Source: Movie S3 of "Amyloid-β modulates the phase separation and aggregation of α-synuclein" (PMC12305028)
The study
The authors mix purified human α-synuclein (αSyn) with amyloid-β (Aβ) variants in a test-tube system without cells, and use confocal microscopy to ask how Aβ affects αSyn phase behaviour and aggregation. In the standard assay, 100 µM αSyn (1% labelled with Alexa Fluor 647) and Aβ in Tris buffer, pH 7.4, with 5% polyethylene glycol are dropped (10 µL) onto a glass-bottom dish and imaged immediately.

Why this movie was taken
It is a second example of αSyn mixed with Aβ42, accompanying a figure that follows single events in space and time. It is one small field, 412 frames. In that figure αSyn is described as red, Aβ42 as green, and thioflavin T (ThT, a dye that brightens on binding amyloid) as yellow. How these colours apply here is unsure: the methods say unlabelled Aβ42 was used with ThT, so green may be ThT signal, and yellow may be overlap of red and green. The Aβ42 concentration, frame interval and scale are not given for this movie.

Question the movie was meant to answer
How do the signals in an αSyn and Aβ42 mixture change over time, and how are they arranged relative to each other?

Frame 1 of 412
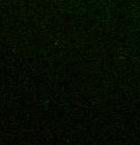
Two purified, largely disordered proteins share a cell-free drop here, so everything that happens must come from their own interactions, the buffer and the glass. α-Synuclein, the presynaptic protein that forms Lewy-body fibrils, has a lipid-binding N-terminus, a sticky central NAC region and an acidic tail. Polyethylene glycol crowds it and, in other work, helps it condense into liquid droplets that can later harden into amyloid. Aβ42 is shorter and far more aggregation-prone; its fibrils form by nucleation, then multiply as their surfaces catalyse new nuclei. The experiment asks whether Aβ42 assemblies give αSyn a place to gather, or αSyn condensates host Aβ42, and in what order and arrangement. αSyn is followed by its Alexa 647-labelled fraction; the second channel may be Aβ42 or, more likely, ThT reporting cross-β structure.

At this moment neither protein has built a detectable assembly in this field. The recording is almost dark, and brightening it elevenfold yields only compression texture and a few faint specks that cannot be assigned to droplets or seeds. Both proteins are therefore probably still dispersed as monomers or oligomers too small to resolve, although structures outside the focal plane, or too dim for this display, remain possible.

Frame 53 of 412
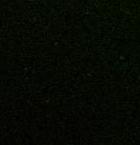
The mixture is still in an apparent lag phase: neither αSyn nor Aβ42 builds a growing droplet or fibril mass here. What it does contain is a sparse population of surface-held bodies. Besides the few specks visible in single frames, about a dozen recur in the same places throughout this interval, most of them so faint that they stand out only when successive frames are combined.

Free submicrometre particles would diffuse away, so these are probably small clusters on the glass, though fixed detector pixels or dirt would look the same. In the paper's first movie of αSyn with Aβ42, similar specks clearly carry the second-channel signal and multiply before αSyn condenses, so Aβ42 aggregates are a reasonable guess. Here their signal is too weak to assign to αSyn or ThT. A few brighten slightly, but none visibly enlarges, so they cannot yet be called nuclei.

The second channel's diffuse background falls by about a quarter, but that is only a few display levels, which bleaching, focus or encoding could explain; it is not evidence that monomer is being consumed. In other work, Aβ42 nuclei form and multiply below detection before ThT rises, which could be happening here unseen.

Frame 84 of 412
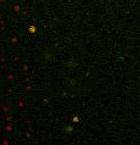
ΑSyn has begun to condense, first along one side of the field, so the apparent lag is ending as a front rather than everywhere at once. From about frame 62 a body enters from that side, travels steadily and stops by about frame 73. It already carries signal in both channels when it lands. Afterwards its αSyn signal rises by roughly 40% while its second-channel signal (ThT or Aβ42) barely changes. The body therefore collects αSyn without growing detectably itself, as expected if an Aβ42-rich surface recruits it, but this site does not show Aβ42 arriving before any αSyn.

Many αSyn puncta then appear nearby and brighten in place. Of thirteen faint specks present on this half of the glass before condensation, about nine now lie under αSyn puncta, far more than chance alignment would give. Faulty pixels are therefore unlikely: most specks are surface sites that favour condensation, whether Aβ42 clusters or dirt. The majority of puncta still have no detectable earlier speck.

Fainter out-of-focus bodies and the second-channel-rich pair ahead of the front move away from the origin side at nearly the same speed, so a flow probably carries them. The front may follow that flow, local concentration or drying.

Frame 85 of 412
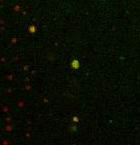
A preformed Aβ42-rich assembly has just settled into the imaged layer, rather than nucleated there. Within one frame, a rounded body, about as bright as anything in the field, occupies a site that held only a faint haze. That haze is a travelling particle: for more than ten frames it advanced from the side where αSyn is condensing, out of focus and at a steady pace, and it reached this spot as the body snapped into focus. It was therefore carried in above the glass and then sank. Growth from monomer in place does not fit.

The body lies ahead of the αSyn front. Second-channel signal is only slightly stronger than its αSyn signal, which suggests a mixed composition on arrival, unless ThT emission leaks between channels. It could have picked up αSyn in solution or where condensation began, and its compact shape could be a clump of fibrils or a droplet.

The αSyn puncta and the earlier mixed body stay in place, while the second-channel-rich partner of the pair keeps moving in the same direction and at almost the same speed as the haze did. One flow probably delivers them all. Whether the newcomer stays and gains αSyn will test the recruitment idea.

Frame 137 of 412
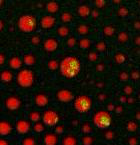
ΑSyn is now phase-separating across the whole field, and its earlier puncta prove to be liquid droplets. They continue to spread from the side where they began, brightening and enlarging, probably by taking up dissolved αSyn. They also coalesce: neighbours merge into an oval that rounds up, and another pair has just joined. Most droplets lack clear second-channel signal, so αSyn can condense without a detectable Aβ42 clump, with polyethylene glycol probably assisting.

The recruitment idea gains support. The newcomer stays, and more Aβ42-rich, probably ThT-positive bodies settle ahead of the front. Each acquires an αSyn coat: on the newcomer, αSyn signal rises by nearly half while second-channel signal stays almost flat. When the newcomer fuses with one of these bodies, their αSyn becomes one rounded droplet, yet their second-channel patches stay irregular and scarcely expand. This suggests gel-like or fibrillar clumps inside fluid αSyn.

Every clump lies off-centre in the same direction. Most remain near where they landed while their droplets bulge toward the side where condensation began, so clumps probably adhere to the glass and the fluid αSyn is drawn past them. The two channels are aligned too closely for an imaging offset to explain this. Wetting of Aβ42 surfaces fits, but whether these surfaces nucleate αSyn or merely capture it remains open.

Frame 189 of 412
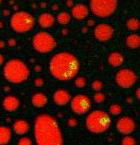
ΑSyn droplets now coarsen mainly by coalescence. Neighbours fuse in bursts, lowering total surface area. Several first combine beside the Aβ42-containing central droplet, which then absorbs their merged body and rounds up, while another new product is still elongated. Fusion empties patches of glass where small αSyn puncta appear and brighten. Dissolved αSyn is therefore probably still supersaturated, though small droplets could also be settling from above. The far side has largely caught up, so the front has almost gone.

The second-channel patches, probably ThT-positive Aβ42 clumps, barely expand as αSyn accumulates around them. They nearly hold position while droplets extend toward the side where condensation began, so their off-centre position grows. This happens even when the added αSyn comes from the other direction: the central droplet's latest partner came from the clumps' side, yet they remain near that edge. The same edge carries a faint speck on several clump-free droplets, and some of those specks lie where specks sat before any αSyn condensed. Old surface sites therefore probably pin the droplets too, each holding one edge while the fluid is drawn away from it. αSyn shows no visible conversion to amyloid.

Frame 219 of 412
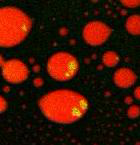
ΑSyn continues to coarsen by coalescence, and this now brings separate Aβ42 clumps together in one droplet. Below the central droplet, two clump-bearing droplets each absorb αSyn-only neighbours, then fuse and round up. The merged droplet takes in more partners and is elongated again. Its αSyn becomes continuous, but the two second-channel patches remain separate and do not visibly spread, as expected for solid or gel-like, probably ThT-positive aggregates in a still-fluid host.

Droplets that lose their hold drift, and they go toward the side where condensation began. A large clump-free droplet moves that way, merges with the earliest clump-bearing droplet and another neighbour, and the product continues in the same direction with a tapered trailing edge. A flow or gradient in the drop probably pulls on all of them. Anchoring varies among clumps: in the central pair one hardly moves, whereas its companion is carried a long way before settling near the same edge. Several clump-free droplets taper toward small specks on the trailing edge, and some of these specks were on the glass before condensation, which supports local pinning.

New αSyn puncta fill the cleared glass, so condensation continues. A slight second-channel rise in some droplets nearest the origin side is too weak to call αSyn amyloid conversion.

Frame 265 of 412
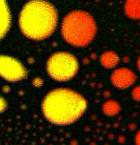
A second transition now sweeps the condensates: αSyn-rich droplets gain second-channel signal throughout their volume, probably ThT binding to newly formed cross-β structure. It starts on the side where condensation began, crosses the clump-bearing droplets and only begins on the far side. The slight early rise I discounted was evidently its onset.

Position predicts timing better than clumps do. Clump-free droplets turn early, and no halo spreads from the Aβ42 clumps; they simply become indistinguishable as their host brightens, which need not mean they dissolve. In related work, αSyn condensates become ThT-positive without any Aβ, monomeric Aβ40 hastens this, and preformed Aβ40 fibrils barely do [PMC12395293]. Because separate droplets turn in sequence, often brightest on the side facing the origin, something diffusible may enter: soluble Aβ42, small seeds or ThT itself. Dye uptake without amyloid conversion remains possible.

Unconverted droplets still fuse, round up and travel. Two large clump-free droplets drift far toward the origin side, slow down, and each halts as its own second-channel signal begins to climb, the second about ten frames after the first. Stiffening or firmer adhesion could stop them, though contact with the glass would too. Tapered droplets were already pinned before brightening, so their persistent shape does not prove solidification.

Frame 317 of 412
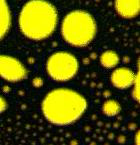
The second transition has now crossed the field: αSyn droplets on the far side gain second-channel signal in sequence, still largely by position. Small puncta there start at about the same time as their larger neighbours but fill more slowly: by now the large droplets carry nearly equal signals in the two channels, while most puncta remain αSyn-weighted and are still gaining αSyn. Each isolated larger droplet brightens with little change in outline, which fits ThT binding to new cross-β structure, or dye or Aβ42 partitioning into existing αSyn, better than bulk growth. No fibrils are visible between droplets.

Smaller far-side droplets brighten almost evenly, without a consistent bias toward the origin, which weakens my evidence for something entering from that side. A spreading cue, or a graded delay in local conditions, could still set the order.

Two αSyn-rich droplets at the far edge fuse just before turning strongly. Within about ten frames a neighbouring droplet comes into apparent contact with the merged body, yet a notch remains between them and no further fusion is clear. Stiffening is plausible, but pinning, wider spacing or a gap too narrow to resolve could also stop coalescence. Saturated signal now hides the Aβ42 clumps and any further maturation.

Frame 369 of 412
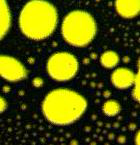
The condensates have largely stopped moving and coarsening, and what continues is their internal conversion. Far-side droplets lose their remaining αSyn-dominated rims, and many intermediate and small puncta gain second-channel signal without clearly enlarging: in the puncta it rises by about a fifth while their αSyn signal rises by under a tenth. Late ThT binding to cross-β structure is the likeliest reading, though dye or Aβ42 uptake remains possible.

Coalescence is absent throughout. At the far edge, the droplet already in apparent contact with its larger neighbour stays so, and the notch between them persists instead of rounding up as earlier fusions did. That strengthens the case for gelled interiors or skins, although blur and saturation could make a narrow gap look like contact. The tapered droplets also keep their shapes, but pinning already explained those.

Small puncta persist beside much larger droplets without visible shrinkage, and their number hardly changes, so αSyn exchange by Ostwald ripening is probably too slow to detect. Little new αSyn condenses, suggesting that the dissolved supply is depleted or exchange is arrested. No fibrils extend beyond the droplets at this resolution.

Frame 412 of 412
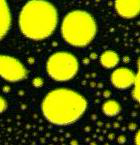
The condensates are now effectively arrested: droplets of every size keep their positions and outlines, and none fuse. The far-edge droplet and its larger neighbour still show the notch where they appear to meet, so if they truly touch, their interiors or skins no longer flow on this timescale.

Only composition still drifts. Intermediate droplets and small puncta become more second-channel-rich without enlarging. The shift is modest and flickers between frames, but it comes from a real gain: second-channel signal rises by roughly a tenth while αSyn signal holds or rises slightly. Loss of the αSyn dye by bleaching or quenching therefore does not explain it. Late ThT binding to cross-β structure is the likeliest cause, with dye or Aβ42 uptake still possible. Larger droplets are too saturated to show whether maturation continues.

Overall, this field shows some Aβ42-rich, probably amyloid bodies acquiring αSyn coats, αSyn condensing and coalescing with or without them, then second-channel signal filling the droplets as motion stops. That order fits liquid-to-solid conversion, but neither αSyn amyloid nor solidity is tested directly here, and no fibrils extend outside.

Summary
In this cell-free mixture, αSyn condenses, coalesces and then appears to solidify, with some condensates collecting around Aβ42-rich bodies. The interval is unknown, so times are frame numbers. Until about frame 60 only faint specks on the glass were present. From frame 62 compact bodies carrying second-channel signal (probably ThT-positive Aβ42) drifted in from one side and settled, and from about frame 72 αSyn puncta appeared from the same side, many on the old specks. By frame 137 the bodies carried αSyn coats, while many αSyn droplets had formed without a detectable body. Through frames 137–219 the droplets behaved as liquids: they fused, rounded up and brought several Aβ42 clumps into shared droplets, where the clumps stayed distinct. Pinned droplets bulged, and free ones drifted, toward the side where condensation began. New αSyn puncta filled the cleared glass. Between about frames 226 and 280 second-channel signal began filling large droplets in sequence from that side, and it had crossed the field by frame 317. The last clear fusion came near frame 283. From 317 to 412 outlines stayed fixed while smaller droplets kept gaining second-channel signal. Conversion to amyloid inside the droplets is the likeliest reading.

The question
The movie answers this partly. The order is clear: bodies with second-channel signal settle ahead of the αSyn front (72–94), already carrying some αSyn-channel signal; αSyn then accumulates around them as droplets (137), the bodies persist as discrete, off-centre patches inside (189–219), and finally the signal overlaps throughout the droplets (265–317), small ones shifting last (317–412). Clump-free droplets follow the same course, so a visible Aβ42 clump is required neither for condensation nor for the late change. Smaller Aβ42 clusters are not excluded, because about nine of thirteen earlier specks on the first half to condense became αSyn sites.

The movie does not establish what the second channel reports. Late overlap could be ThT on αSyn amyloid, Aβ42 entry or dye uptake. Saturation hides the clumps' fate, and without an αSyn-only control Aβ42's causal role remains untested here. In related work αSyn condensates without Aβ also become ThT-positive, only later than with Aβ40 [PMC12395293].

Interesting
1. The Aβ42-rich bodies, condensation and the later second-channel rise all came from the same side, while large droplets later drifted back toward it. A flow, or a gradient of concentration, drying, dye or diffusible seeds, could set all of these. The order is clear, the cause uncertain. Imaging a sealed, premixed chamber and introducing ThT or seeds from a chosen side would separate these.

2. Aβ42-rich clumps stayed distinct inside fluid αSyn, and no halo of second-channel signal spread from them. They may be wetted by αSyn and pin it to the glass without acting as the main conversion seeds. I am fairly confident they stayed distinct before saturation, less so about seeding. Separately labelled Aβ42, an amyloid dye and unsaturated imaging, with preformed fibrils added as a comparison, would test this.

3. Drift and coalescence ceased as second-channel signal filled the droplets. Two drifting droplets each halted as their own signal began to rise, and an apparent contact at the far edge kept its notch from about frame 290 to the end. Gelled interiors or skins could arrest coarsening. Confidence is moderate, because pinning, spacing or a hidden gap could contribute. Photobleaching recovery at core and rim, plus pushing droplets together with optical tweezers, would test this.

